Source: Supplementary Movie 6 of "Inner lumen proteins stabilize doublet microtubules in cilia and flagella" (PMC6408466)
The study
The authors work with the green alga Chlamydomonas and ask what two flagellar proteins, FAP45 and FAP52, do in the doublet microtubules (a complete A-tubule with an incomplete B-tubule attached) of the axoneme. They use mutants lacking one or both proteins.

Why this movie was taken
It is one of a set comparing wild type, the single mutants and the double mutant. This one shows a doublet microtubule from the double mutant fap45fap52, isolated from a demembranated, frayed axoneme and lying on mica in buffer at room temperature. It is imaged by high-speed atomic force microscopy, in which a fine tip repeatedly taps the surface. There is no fluorescent marker; the colour scale is surface height, normally brighter for higher. At time 0 the tip was pushed harder into the B-tubule to make a small hole, then normal imaging resumed. Single panel; printed clock from -1 s to 54 s, about 1 s per frame. Scale bar 100 nm.

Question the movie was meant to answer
What happens to the B-tubule of this mutant after local damage, over what time and where along the doublet?

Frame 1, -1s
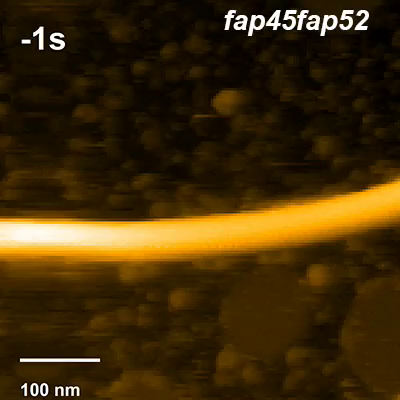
This filament is a single doublet microtubule, the structural unit that repeats nine times around the axoneme. Its A-tubule is a complete ring of 13 tubulin protofilaments, and its B-tubule is an incomplete wall of 10, sealed to the A-tubule along an outer and an inner junction. In a beating flagellum, dyneins anchored on one doublet's A-tubule walk along the neighbour's B-tubule, so the B-tubule wall must bear repeated load and bending. Structural work places FAP45 and FAP52 inside the B-tubule lumen, bound to the inner face of its protofilaments, with FAP52 close to the inner junction. This doublet lacks both. The coming tip push asks whether tubulin contacts and the remaining proteins can confine a small break, or whether the lattice comes apart from it. No free tubulin is mentioned in the buffer, so regrowth is not expected.

Before the push, the doublet is unbroken: a smooth, gently curved ridge crosses the field without a gap or notch, so losing both proteins does not by itself collapse this stretch. One end stands higher, probably because the doublet twists or lifts there, exposing the B-tubule differently. Individual protofilaments and the A–B boundary are not resolved, so tubule identity cannot be read from this frame alone.

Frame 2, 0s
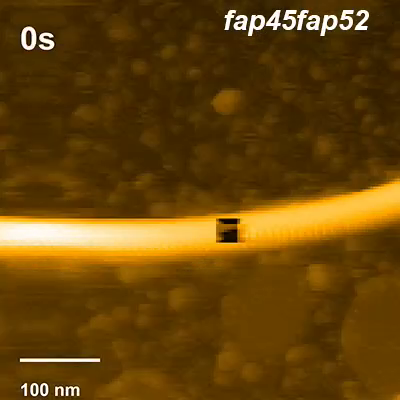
The tip is now being driven into the doublet wall, and the lattice takes the load in one small patch without failing beyond it. The low patch is about 30 nm on a side, roughly four tubulin dimers (8 nm each) along a protofilament and wide enough to cover several neighbouring protofilaments. Its straight edges follow the scan, so it marks where extra force was applied. Its depth mixes tip indentation with real tubulin loss, and the true hole can only be judged once gentle imaging resumes.

Within the patch, a less depressed band separates two deeper zones, possibly because the wall resisted or broke unevenly. On both sides the doublet keeps its height, width and curve, so no crack has yet run along it. Breaking lateral and longitudinal tubulin contacts would leave exposed protofilament ends, the likely starting points for any further loss. The overall lightening of the mica is a change of height scale.

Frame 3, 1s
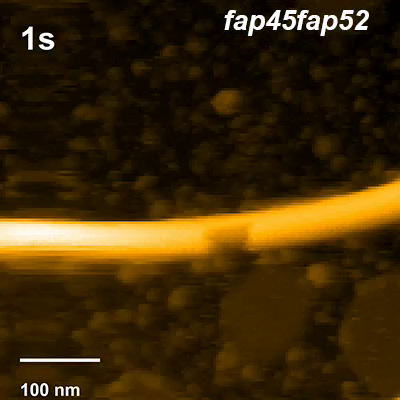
With gentle imaging restored, the doublet shows a real break: one side of its wall is missing over about 50 nm, while a continuous strip of lattice still bridges the gap along the opposite side. The strip is probably the A-tubule, a closed ring, and the notched side the B-tubule, which would place the B-tubule along the side where the notch opens to the mica. Part of the pushed patch next to the strip has regained height, so that portion was mostly pressed down and sprang back.

The gap is wider than the roughly 30 nm patch and now reaches the doublet's outer flank. A finite tip makes gaps look narrower, so tubulin was probably lost beyond the patch, perhaps one or two dimers on each side. One frame cannot separate collateral breakage during the push from early spontaneous loss. Both ends of the gap are abrupt, and the wall beyond them keeps its height and width, so no long-range unzipping has occurred by 1 s.

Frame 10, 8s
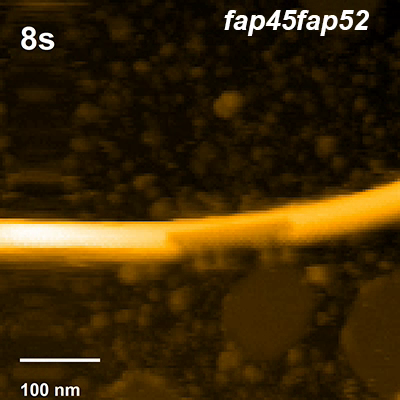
The B-tubule is now coming apart from the wound in both directions along the doublet, while the strip beside it, still probably the A-tubule, stays continuous at a fairly even height. Gentle imaging followed the push, so this loss spreads by itself, although the tapping tip may speed it. That supports the tubule assignment, because the surviving strip receives the same tapping.

The gap grows from about 50 to 150 nm in 7 s, each end retreating some 50 nm, or nearly one tubulin dimer length per second. It advances in small increments, with little gain in the last second. Dimers, singly or in small groups, are probably leaving exposed protofilament ends. A freely shrinking microtubule typically loses length tens of times faster, so something still holds this lattice, perhaps its junctions or remaining luminal proteins.

The ends are slanted: on the thicker side, the outer flank reaches farther into the gap than the wall beside the strip, suggesting that protofilaments retreat unevenly. No peeling, curled protofilaments are resolved.

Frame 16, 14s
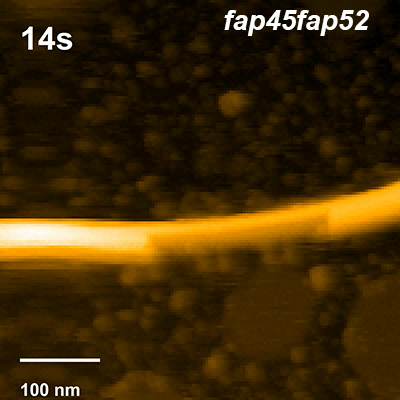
The B-tubule keeps disassembling from both ends of the wound, but the ends no longer keep pace. The gap grows from about 150 to 225 nm. At the thinner, lower side the wall beside the strip retreats about 45 nm, roughly three quarters of this by 11 s; it then slows while the outer flank, which had been left protruding, catches up and the end turns nearly square. The thicker side loses only about 25–30 nm and also does so unevenly.

On that thicker side too, the wall beside the strip recedes first, leaving the outer flank protruding. Between 10 and 11 s roughly 20 nm of that flank disappears and the end becomes almost square. Protofilaments left without a lateral neighbour probably hold their tubulin less tightly, so a projecting group is lost quickly. That both ends pass through the same slanted-then-square sequence suggests it belongs to the B-tubule lattice and not to one end.

The gap exposes a tubulin plus end on one side and a minus end on the other, so polarity could explain the unequal rates; mica contact or doublet twist could too. The probable A-tubule strip is continuous along its newly exposed length, and no second break appears in view.

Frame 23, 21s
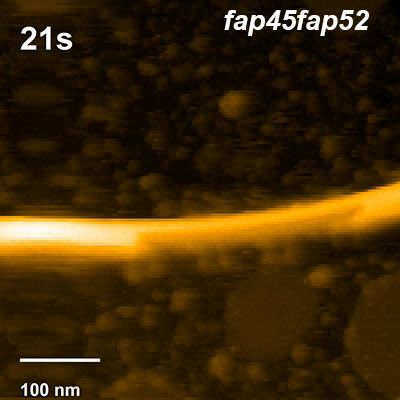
The B-tubule keeps losing tubulin from both ends, and the gap between them lengthens from about 225 to 280 nm, but the two ends now behave very differently. On the thinner side the wall retreats another 40–45 nm, close to its earlier pace of nearly one dimer length per second. The thicker side gives up only about 15 nm, almost all between 16 and 19 s, with stalls before and after. This pause-and-slip pattern suggests a few stable contacts that, once lost, release about two dimer layers; what makes them stable is not visible.

The thinner-side end changes from nearly square to slanted, its outer flank now lagging behind the wall beside the strip. Protofilaments nearest that junction may be leaving first, as earlier on the thicker side; FAP52's absence near the inner junction could contribute, but which junction this is cannot be read here. The persistent rate difference fits opposite tubulin polarity, though local height or twist remains possible. The probable A-tubule strip stays unbroken.

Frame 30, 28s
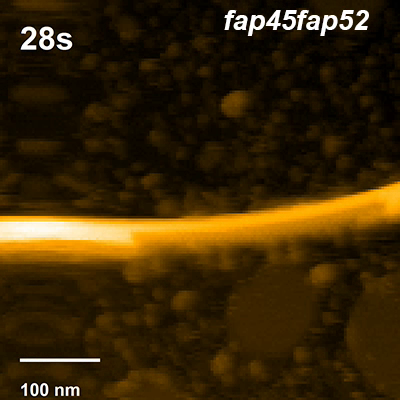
The B-tubule keeps disassembling mostly from one end. On the thinner side the wall retreats another 35 nm or so, slightly slower than before, while the thicker side holds still until about 25 s and then yields only about 10 nm, roughly one dimer layer. The gap reaches about 320 nm.

On the thinner side, the upper part of the outer flank that lagged behind at 21 s is gone by 24–25 s, leaving the raised wall with a nearly square end. Both ends went through the same sequence earlier, which supports the idea that protofilaments stripped of a neighbour soon lose their tubulin. The flank is not lost completely, though: a low ledge stays about 30 nm ahead of the wall and recedes with it, probably the lowest B-tubule protofilaments near the mica, which seem to outlast those above.

The thicker end's long stall suggests a local brake, perhaps a remaining junction or luminal protein, or support from the mica; a fixed polarity difference alone would not explain why this end slowed after starting at an equal pace. The probable A-tubule strip remains continuous. The thinner-side end is now within about 20 nm of leaving the field, so its retreat can soon no longer be followed.

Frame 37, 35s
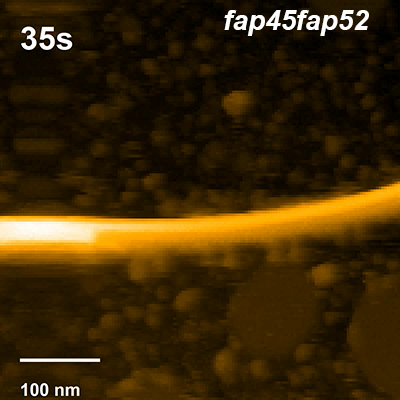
The B-tubule's stalled end, on the thicker side, has released and is shortening again. It retreats about 45 nm in 7 s, little at first and then fairly steadily, bringing its average back to nearly one dimer length per second, close to its initial pace. The brake was therefore local and temporary: probably a few stronger junction or luminal contacts, or a supported patch of wall, now passed. This weakens the idea that fixed tubulin polarity explains the unequal rates.

As this end recedes, a low ledge on its outer flank is left about 30 nm ahead of the high wall, perhaps lower B-tubule protofilaments that outlast their neighbours.

The opposite end retreats out of the field between 31 and 33 s, so only one end can now be followed. At least 380 nm of B-tubule wall is missing, while the probable A-tubule remains continuous along that length, showing that losing the B-tubule does not by itself destabilise it over this time.

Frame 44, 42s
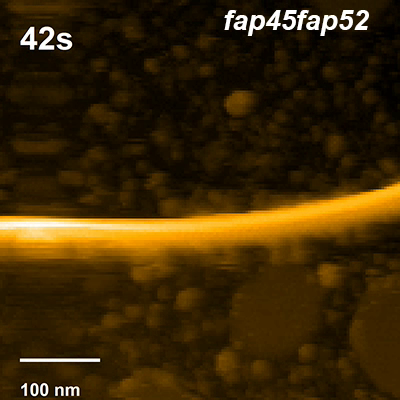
The last visible stretch of B-tubule is now attacked from both ends and breaks down. From 35 to 39 s the followed end retreats nearly 30 nm, keeping its recent average of about 7 nm per second, though much of this comes in one step between 36 and 37 s. At 37 s another retreating edge comes into view from beyond the field, so the remaining wall is an island, about 100 nm long at first and 80 nm by 39 s. This edge is a further B-tubule end, either a second break or a pre-existing free end; its origin lies outside view.

The island roughly halves between 39 and 40 s, as both of its ends give way, pauses, then by 42 s loses most of its height with little further shortening. A short remnant supported by few neighbours is probably less stable, so its protofilaments may detach or sag together, perhaps helped by the tapping tip. Faint low material along the outer flank suggests some residue on the mica.

The probable A-tubule remains continuous across the whole field.

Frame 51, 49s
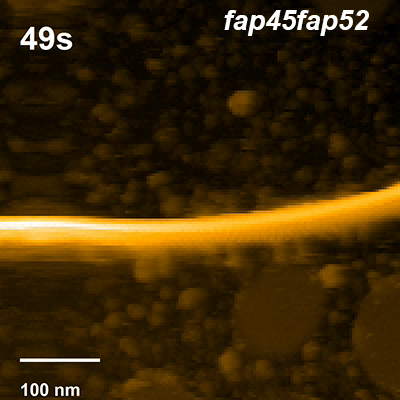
The last tall B-tubule wall in view is now gone, leaving what is probably a nearly bare A-tubule. The remnant beside the strip fades over 43–44 s and is barely distinct by 45 s; only a shallow rise, far lower than the former wall, can be detected there afterwards, perhaps a few tubulins or junction proteins that have not left. Otherwise the strip barely changes, so disassembly here stops because the high B-tubule wall has run out. Roughly 500 nm of doublet has been stripped in about 45 s after one small break.

The probable A-tubule stays continuous under the same tapping, as expected of a closed ring with no exposed protofilament ends along its length. The strip still stands higher toward the thicker side, so that height belongs at least partly to the A-tubule or its support, and not only to a twist exposing the B-tubule.

Along the former B-tubule flank a low, faint ledge persists, possibly a few protofilaments, junction proteins or tubulin stuck to the mica. Complete removal of every B-tubule component therefore cannot be claimed.

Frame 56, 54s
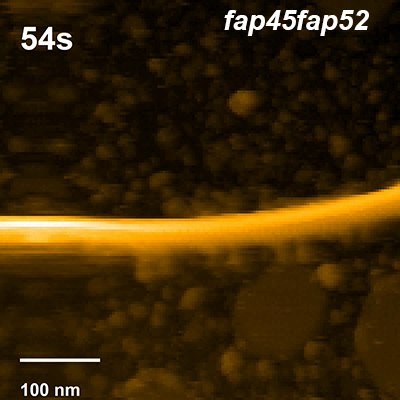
The doublet has reached a nearly stable end state: the probable A-tubule is unbroken across the field and keeps its course from 49 to 54 s. It has now withstood about 9 s of tapping since the last tall B-tubule wall disappeared, and its earliest exposed stretch has lasted over 50 s. The shallow rise where the last island stood is still there and a little clearer at 52–54 s than at 49 s, but it stays far below the height of the lost wall and does not lengthen, so it is residue or scan-to-scan variation and not regrowth, which is not expected without added tubulin. The low ledge along the former B-tubule flank also persists, so whatever remains there is not clearly being lost.

In this doublet, then, a small hole was not contained. Tubulin loss spread both ways along the B-tubule, with pauses, while the A-tubule survived. Lacking FAP45 and FAP52, the B-tubule probably has too few cross-links between protofilaments, or at the inner junction, to hold its cut ends. Cryo-EM places FAP45 along the ridge between two B-tubule protofilaments and FAP52 at the inner junction, touching each other (PMC6994238), which fits that idea. Attributing the collapse to the missing proteins still rests on comparison with wild type and single mutants under the same tapping.

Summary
A doublet microtubule joins a complete A-tubule to an incomplete B-tubule, whose protofilaments hold together by tubulin contacts, junctions and luminal proteins. This doublet, lacking FAP45 and FAP52, was continuous before damage (-1 s). The tip push at 0 s left a gap of 50–60 nm in one side of the wall by 1 s. The B-tubule then lost tubulin from both cut ends: the gap reached about 150 nm at 8 s, 280 nm at 21 s and 320 nm at 28 s. One end kept retreating, passing repeatedly from slanted to square, and left the field at 31–33 s; the other slowed, stalled until about 25 s, then resumed at about 7 nm per second. Another retreating edge came into view at 37 s, leaving an island that shrank and lost its distinct wall by 45 s. The strip, probably the A-tubule, stayed continuous to 54 s. Because it survived the same tapping, the B-tubule appears to be the weaker lattice, though a low ledge and a shallow rise remained beside it.

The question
After local damage, the B-tubule of this doublet disassembles progressively in both directions along its length, while the probable A-tubule persists. Each end initially retreats about 7 nm per second, nearly one dimer length, and almost all the raised B-tubule wall across the roughly 500 nm field is gone by 45 s. The last stretch was also lost from an end that entered from outside the field. The frames at 1, 8, 21 and 28 s show the spread, and those at 42–54 s show the end state. The movie answers the question clearly for this doublet. In the companion movies, one doublet each, the gap stays far smaller: about 60–80 nm in wild type, about 50 nm in fap52 and roughly 130 nm in fap45 at about 60 s. That supports the double loss making the B-tubule much weaker than either single loss does, but single examples cannot show how typical this is or exclude differences in tapping force or in the first hole.

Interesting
First, the thicker-side end slowed, stalled and then recovered its pace. The pauses are clear; remaining junction or luminal proteins acting as local brakes is a guess, and mica support could do the same. Polarity-marked doublets, pause positions compared across many of them, and different tapping forces would separate these.

Second, the B-tubule shortened tens of times more slowly than a freely shrinking microtubule typically does. The slow rate is well supported here; that the A-tubule template or junctions restrain dimer loss is moderately likely. Purified microtubules and other junction mutants could be compared in the same buffer under the same tapping.

Third, another B-tubule edge came into view at 37 s. Its retreat is visible, but its origin is not: it could be a natural end, a fraying break or a spontaneous defect, and I am unsure which. Wider scans before damage, and undamaged doublets tapped for equal times, would show whether this mutant B-tubule opens without a deliberate hole.

